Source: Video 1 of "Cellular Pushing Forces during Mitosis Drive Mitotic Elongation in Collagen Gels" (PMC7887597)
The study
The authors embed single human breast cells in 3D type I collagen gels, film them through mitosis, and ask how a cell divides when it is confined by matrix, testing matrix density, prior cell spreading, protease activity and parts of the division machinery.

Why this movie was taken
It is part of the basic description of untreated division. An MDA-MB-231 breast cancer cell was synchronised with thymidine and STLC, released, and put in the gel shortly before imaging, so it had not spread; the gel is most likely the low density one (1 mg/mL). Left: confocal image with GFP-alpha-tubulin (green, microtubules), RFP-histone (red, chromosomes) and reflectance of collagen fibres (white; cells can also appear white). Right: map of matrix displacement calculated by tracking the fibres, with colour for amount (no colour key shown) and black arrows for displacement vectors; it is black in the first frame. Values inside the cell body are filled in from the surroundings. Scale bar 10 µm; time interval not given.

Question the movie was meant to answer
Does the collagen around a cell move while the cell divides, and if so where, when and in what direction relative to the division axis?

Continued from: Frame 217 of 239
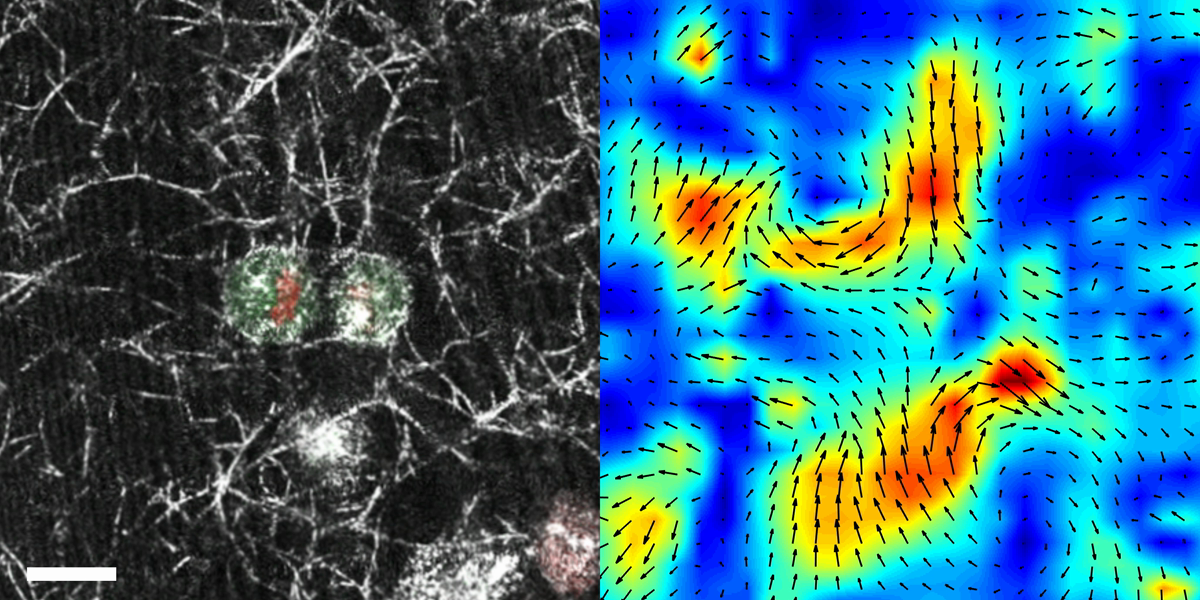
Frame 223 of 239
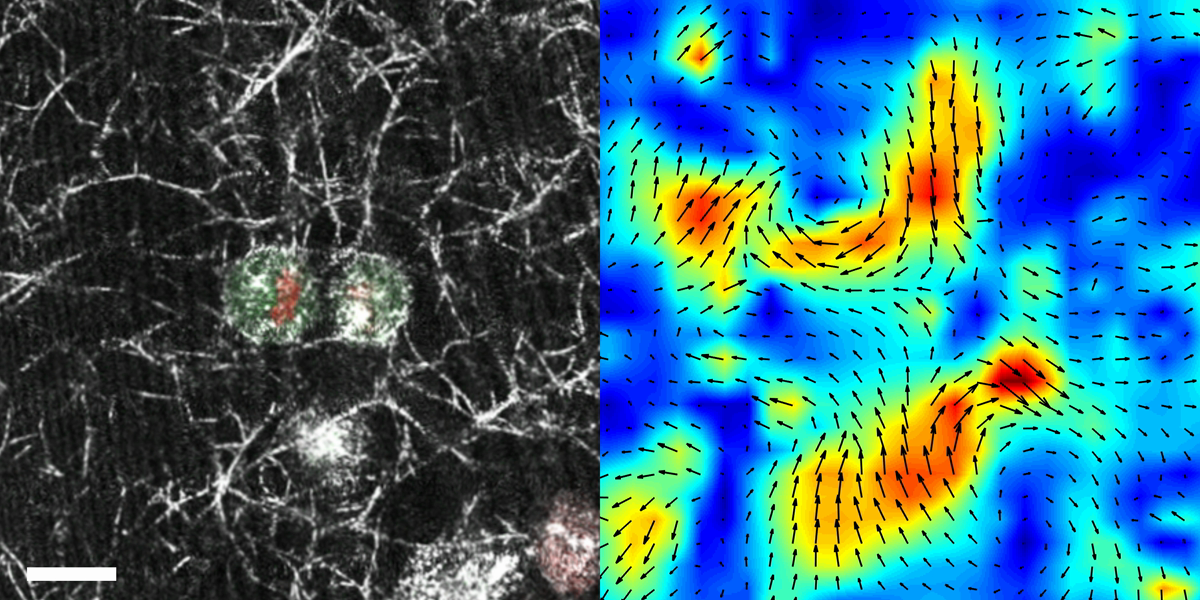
The daughters show no further progress toward separation. They remain two rounded cells with the same dark gap between them, histone-labelled chromosomes unmoved and no tubulin-rich midbody resolved. The fibres, every displacement patch and even the fine speckle repeat, so this is again one recorded time point held over several frames. The stillness says nothing about whether the ring has stopped constricting, the bridge is stable, or the collagen is holding its remaining strain.

The partial return of collagen at the equator therefore rests on a single time step. It was opposite in direction on the two sides, which supports elastic recoil, but it was only about 0.1 µm and most of the inward displacement is still present. Continued tension from the daughters would hold fibres in, and rearranged or entangled fibres would stay there without any force, so the remaining displacement does not show which applies. Further recoil would point to an elastic matrix released by the ring, whereas a lasting offset would point to continued pulling or to fibres left rearranged.

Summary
A dividing cell reshapes its surroundings because its cortex changes shape inside a fibre network it touches. At frame 1 this MDA-MB-231 cell was a 14 µm sphere, and by frame 25 its histone-labelled chromosomes formed two facing anaphase plates about 8.5 µm apart. From frame 49 the cell lengthened, reaching about 17.5 by 11 µm by frame 121, and collagen moved outward near both poles. At frame 145 a furrow appeared and fibres at both poles buckled, one kinking and one bowing. Small inward motion at the equator appeared on both sides by frame 73, before any distinct furrow, and jumped to about 0.6 µm when the furrow deepened (frame 199). By frame 217 two round daughters were separated in this plane, spanning about 21 µm, and collagen beside the equator had sprung back by about 0.1 µm. Tightening equatorial actomyosin probably contributed to both effects, but myosin and adhesions were unlabelled, and spindle pushing is not excluded. Abscission was not seen. The movie holds each of ten recorded time points for about 24 frames, so real durations are unknown.

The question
Yes, collagen moves while the cell divides, and this movie answers the question partly. During elongation it moves mainly outward along the division axis, close to the poles (frames 49–121), by about 0.3–0.9 µm. From frame 73 it also moves inward, roughly perpendicular to that axis, and during furrowing this equatorial inflow dominates, reaching about 20 µm on one side (frame 199) before partly reversing (frame 217). Frames 121 and 199 show the two phases best, and frame 145 the buckling that shows fibres under compression. Another movie of this study, in medium density gel, shows a similar pattern of polar push and lateral inflow. The pattern's directions are clearer than its size: distant patches persist, one inflow stream overlaps a bright neighbour, and buckled fibres at the poles are hard to track. One cell in one plane cannot establish force, adhesion or generality.

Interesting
1. The cell lengthened by about half while its chromosome sets stayed about 8.5 µm apart in this plane, ending toward the furrow side of each daughter. Cortical contraction may drive much of the elongation. My confidence is low to moderate, since one set leaves the focal plane, and the study's description of its spindle-cutting movie reports beads moving back toward the cell, which implies a spindle contribution; my own average over the beads there did not resolve it. Volumetric imaging with spindle-pole markers, plus separate inhibition of midzone sliding and cortical myosin, would test this.

2. Inflow began before a visible furrow and extended farther than the cell's own diameter, which may mean that a mitotic cell keeps adhesions at its equator. Integrins act at the furrow of cells on fibronectin (PMC3742740), yet mitotic cells fail to couple newly bound integrins to actomyosin (PMC10104879). The timing is fairly secure, the adhesion uncertain; polar pushing or a retreating surface could also draw the gel inward. Integrin blocking, fibre cutting and imaging of active integrin with myosin could separate these.

3. Polar push stayed local while equatorial pull travelled far. Fibres that buckle under compression are expected to favour contractile stress (PMC10131159), so the network may filter what distant cells feel. Buckling is secure here, its role in the asymmetry a guess; comparing reach in gels with stiffer or crosslinked fibres would test it.

